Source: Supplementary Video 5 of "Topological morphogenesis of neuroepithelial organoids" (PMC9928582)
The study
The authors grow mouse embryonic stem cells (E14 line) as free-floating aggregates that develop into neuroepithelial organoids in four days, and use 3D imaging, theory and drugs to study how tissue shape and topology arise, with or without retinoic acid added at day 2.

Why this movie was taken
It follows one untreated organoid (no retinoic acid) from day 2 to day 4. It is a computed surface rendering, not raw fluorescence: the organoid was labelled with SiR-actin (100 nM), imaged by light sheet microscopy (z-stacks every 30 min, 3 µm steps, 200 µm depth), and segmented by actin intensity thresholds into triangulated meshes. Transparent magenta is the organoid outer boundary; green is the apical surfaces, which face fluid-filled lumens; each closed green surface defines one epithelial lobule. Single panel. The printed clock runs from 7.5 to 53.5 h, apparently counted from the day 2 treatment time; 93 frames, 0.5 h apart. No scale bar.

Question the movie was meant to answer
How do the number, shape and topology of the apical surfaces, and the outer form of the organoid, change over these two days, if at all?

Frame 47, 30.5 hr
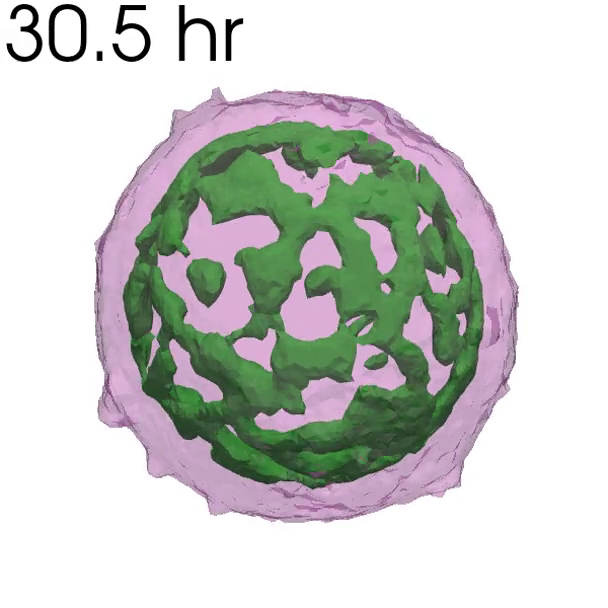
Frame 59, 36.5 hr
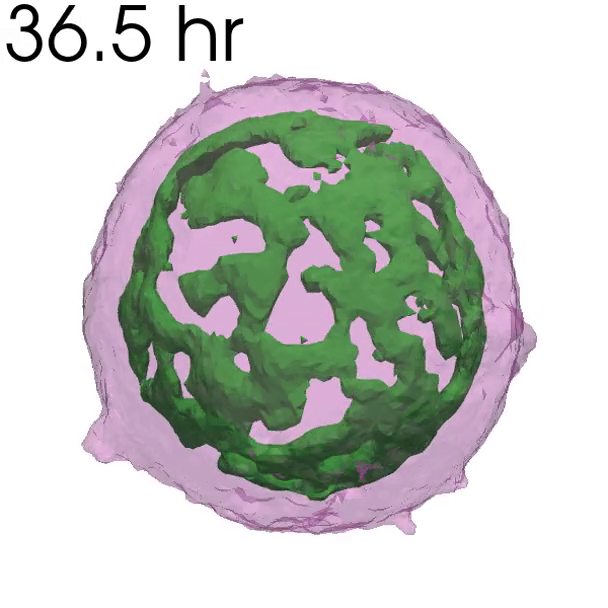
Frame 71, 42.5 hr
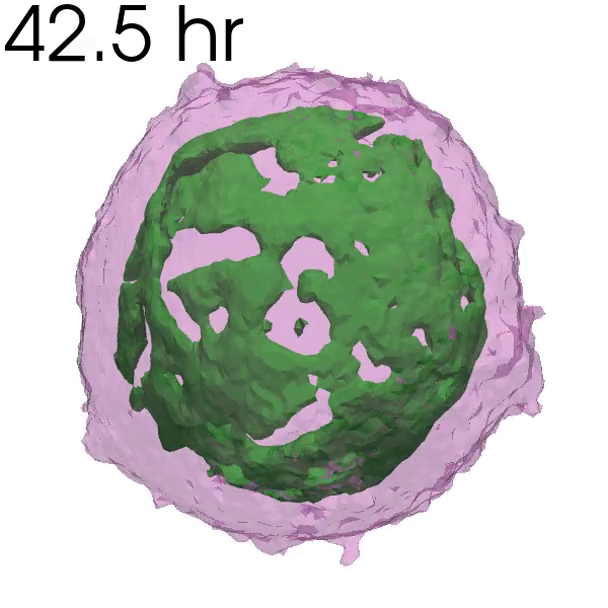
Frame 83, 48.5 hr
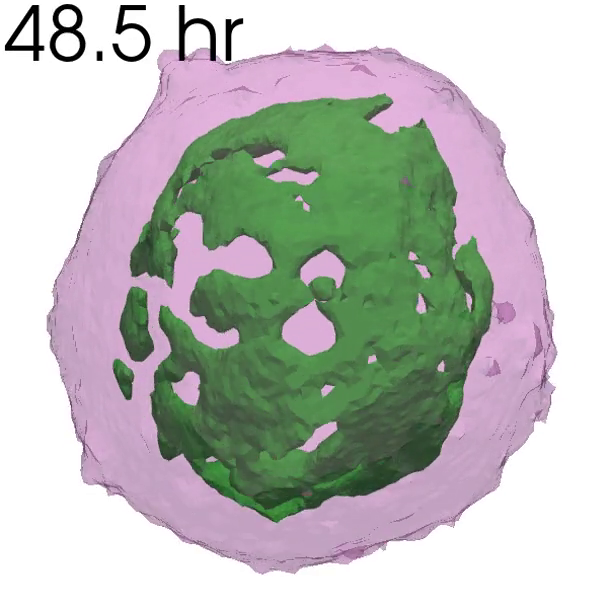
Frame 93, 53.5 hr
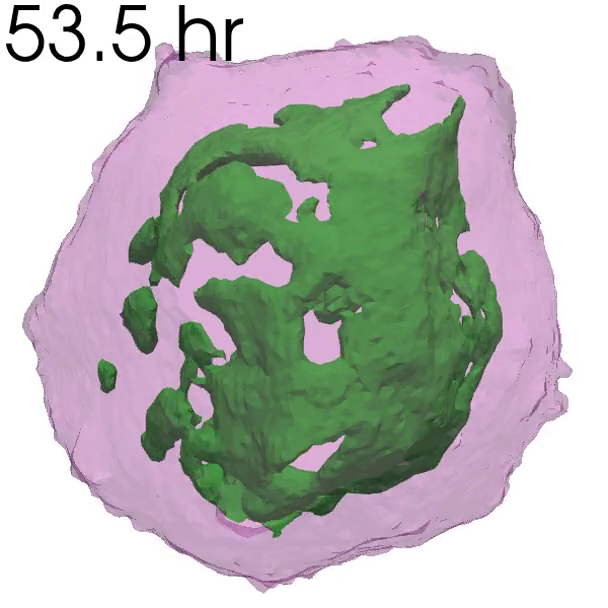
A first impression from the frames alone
Windows may close by division: an apical bridge cuts a large window into daughters, and the smaller daughter then disappears. Three sites follow a similar sequence. The stub pinches the central window at 42.5 h and divides it by 44 h; the upper daughter shrinks and looks closed by 53 h. A small upper piece is cut off the lower cleft at about 42.5-44 h and is gone by about 50.5 h. The left lobe's hook encloses a small window by 42.5 h that closes by about 46 h. If a window is a tissue bridge between joined lumens, this means a broad septum is first split into pillars and a thin pillar then breaks. Handle number would rise briefly before falling, which differs from simple ring-like narrowing. The notes give the events singly but not as a shared route. The link between splitting and closure is inference, and the stub may partly lie at another depth.

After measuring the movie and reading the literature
Splitting windows are real; no route to closing
In one growing brain-like tissue ball, gaps between joined fluid cavities are sometimes cut in two, but the smaller piece rejoined in 28 of 58 cases and vanished in 26, no more often than uncut gaps of similar size, so cutting is not shown to be a step towards closing.

The decisive tests, handle number in 3D and repeats in other untreated organoids, could not be run: the films show one untreated organoid in one view. What follows is limited to that organoid's 2D windows.

In untreated neuroepithelial organoids, separate fluid cavities join into one perforated shell. Each window is a place where tissue still spans the shell. The first reader proposed that a bridge cuts a window and the smaller piece then vanishes.

Two of the three named sites show this order in the rendering. The central window is single at frame 73 and double at 74; its upper piece falls from 1462 px to 104 px at frame 90 and is gone by 93. The left hook cuts off a 342 px window at frame 71 that is gone by 78. The lower-cleft piece rejoins, fades, grows and fades again, as flicker would.

Raw actin was checked at the central site only. A barrier between the two dark windows rises from 0.02-0.07 to 0.44, so the split is not just a mesh error, although a projection cannot exclude overlap in depth. The barrier later falls to about 0.2, and the upper window is still visible when the raw film ends. Its closure is unverified, and a bulb apparently at another depth fills it in the rendering.

Across all windows, 28 of 58 small daughters re-merged, 26 closed and 4 stayed open within 8 frames. Counting each uncut window once, daughters did not close more often: 7 of 18 against 28 of 45 at 80-400 px (p=0.10), and 0 of 11 against 4 of 18 at 400-2000 px (p=0.27). Three minimum sizes and two horizons agreed. Of 28 persistent closures, 10 were split-born.

Several results limit this. The left hook fits the proposal. The central piece took 18 frames to go, longer than the test horizons. Groups are small, reappearing windows blur origins, and a cut piece has a neighbour to rejoin. A minority route is therefore possible; a general one is not supported.

Both halves are already in the source paper. Cutting a window is its cis fusion (Fig. 2e,g), and untreated genus rises to about 45 h and then falls (Fig. 2d and Extended Data 3d, 6e). Passage loss is not discussed in the text read. In blood vessels, meshes merge or fragment and pillars merge or rupture, and tissue islands disappear.

That windows close because enlarging lumens narrow them is my inference; cause was not tested.

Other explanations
A. Real general route, split then break. For: left hook, and the central site in the rendering. Against: 28 of 58 daughters re-merged; no excess closure. About 10%.
B. Threshold flicker as the whole story. For: apical surfaces use the highest multi-Otsu class on 3 um slices; 149 windows of at least 15 px appear de novo; the lower cleft flickers. Against: the raw actin barrier rises at the central split. About 15% as the whole story; it surely contributes to small events.
C. Mixed or other: about 5%.
Site-level alternatives for the central closure, not exclusive and not settled: overlap of a bulb at another depth, about 40%; weakening of the bridge and rejoining, since the barrier falls to about 0.2, about 25%, with rising haze able to mimic it. A maximum projection cannot exclude depth overlap for the split either.

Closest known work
PMC9928582 (source, opened): nearest. Same cutting event (cis fusion) and same genus rise and fall; it does not follow single passages to their loss. What is left as new is only a per-window tally in one organoid, which gives no support to a split-first route.
PMC10706262 (passages opened): zebrafish caudal vein; meshes mainly merge, less often fragment; 26 of 78 pillars disappear, 17 by merging and 9 by thinning and rupture. Same repertoire, different tissue, with flow.
PMC8669669 (passages opened): chick CAM; tissue islands disappear as vessels coalesce ('reverse intussusception'). Same loss of tissue within a joined lumen; no split-first step in the passages read.
PMC12238380 (not opened; abstract opening only): lumen fusion in three systems.

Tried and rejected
Window-overlap matching of main to raw gave flat optima and displacement matching failed for the main film; solved through the curvature film. First displacement script failed on a library argument. A first comparison used 153-158 non-independent uncut window-frames (90 of 158 and 13 of 153 closed); replaced by one frame per track, same conclusion. My early reading that the raw central windows fully rejoin was dropped: the barrier falls to about 0.2, not to its pre-split 0.02-0.07. Printed clocks of the curvature and raw films disagree by 3.5 h for matched frames, so clocks were not used for alignment.

